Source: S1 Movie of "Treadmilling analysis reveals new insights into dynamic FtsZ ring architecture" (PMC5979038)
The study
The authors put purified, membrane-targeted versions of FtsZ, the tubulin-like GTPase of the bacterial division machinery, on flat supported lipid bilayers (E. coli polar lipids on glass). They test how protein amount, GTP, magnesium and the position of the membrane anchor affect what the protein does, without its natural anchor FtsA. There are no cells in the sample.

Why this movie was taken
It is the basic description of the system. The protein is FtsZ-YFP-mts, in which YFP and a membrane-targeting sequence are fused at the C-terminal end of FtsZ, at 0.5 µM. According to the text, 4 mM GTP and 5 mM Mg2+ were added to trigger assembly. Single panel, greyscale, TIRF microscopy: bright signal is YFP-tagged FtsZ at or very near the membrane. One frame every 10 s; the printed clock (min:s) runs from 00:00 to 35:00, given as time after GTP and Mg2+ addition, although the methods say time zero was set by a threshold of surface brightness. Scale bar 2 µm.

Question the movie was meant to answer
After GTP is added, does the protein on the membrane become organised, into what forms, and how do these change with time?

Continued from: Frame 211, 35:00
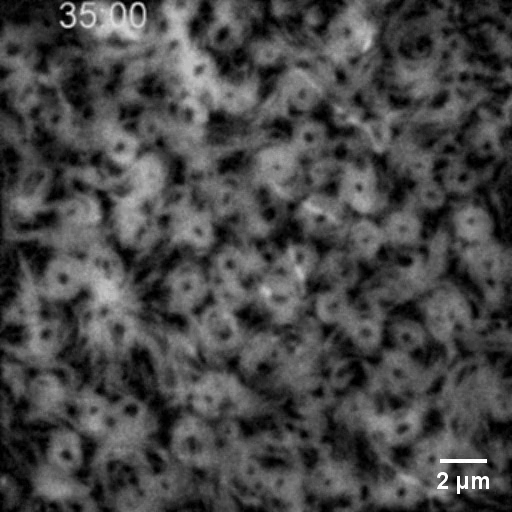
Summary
FtsZ joins GTP-bound subunits head to tail into polar, intrinsically curved filaments. The membrane-targeting sequence holds them on the bilayer, and GTP hydrolysis is known to keep subunits exchanging. At 00:00 FtsZ lies as short, disordered threads. By 04:30 it forms a denser carpet of arcs and loops, and from about 06:40 to 09:20 many discrete rings, mostly near 1 µm across. At 5–8 min fewer than a fifth of rings can be found again 30 s later.

From about 10 to 23 min, open strands curl into rings, rings open and reclose, and bundles gather, branch and loosen. From 23 to 35 min broad-walled rings with small lumens dominate, and around 40–55% hold their sites for two minutes. The mean signal on the membrane nearly doubles over the movie. Probably filaments follow their own curvature to close, then add turns by lateral association.

The rings are not static. From at least 05:00–07:40 to 35:00, the uneven signal along their rims shifts clockwise, about 40° per 10 s or roughly 30 nm/s. This fits treadmilling, which runs at about 35 nm/s for the same chimera in other work (PMC7320174). In the study's companion movie, rings of a GTPase-dead version show no such shift. No general disassembly is seen by 35:00.

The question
Yes: membrane-bound FtsZ becomes organised without FtsA. It passes from scattered threads (00:00) through curved strands and loops (04:30) to discrete rings (07:40–09:20), then rings mixed with strands and bundles (14:50), thicker and sometimes nested rings (20:30), and crowded, broad-walled rings with dense nodes (35:00). Within the rings, material circulates clockwise at a steady pace while the rings themselves become more durable. The movie answers clearly which forms appear and in what order, for this one condition. Winding, opening and reclosure are inferred from 10 s snapshots, and the circulation emerges from averaging many rings. It does not measure exchange of single subunits, nor show whether GTP, Mg2+ or anchor position is responsible; the GTPase-dead companion points to hydrolysis.

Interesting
1. Ring walls broaden from about 0.32 to 0.5 µm while lumens stay near 0.4 µm, so rings grow mostly outward (compare 09:20, 20:30 and 35:00). The finest strands do not widen, so soft focus is not the cause. Early turns may template later ones, with filament stiffness or preferred curvature setting a minimum lumen. The trend is fairly certain, the mechanism not. Super-resolution or electron microscopy could count turns, and two-colour sequential addition could show where new FtsZ enters.

2. Rings stay longer in place but do not slow down inside: circulation is about 30 nm/s for small and large rings alike, early and late. A speed set by the polymer's own cycle would explain this, and lateral packing may hold the site. I am confident of the direction, less of the cause. GTPase mutants, GTP depletion and single-molecule tracking could test it.

3. Rings and bundles interconvert: a band obscuring a ring resolves into two rings by 23:50, and a ring pair becomes a ribbon by 26:40. With FtsA-anchored FtsZ, chiral rings and bands also coexist and interconvert at intermediate densities (PMC10709145), so curvature, lateral attraction and density may be nearly balanced. Varying surface density or Mg2+ should shift the balance.

4. Sharp threads appear from about 25:00 and persist to 35:00. They may be rigid bundles, aggregates or membrane defects; I am unsure. A lipid dye, photobleaching and GTP depletion or replenishment could separate these.

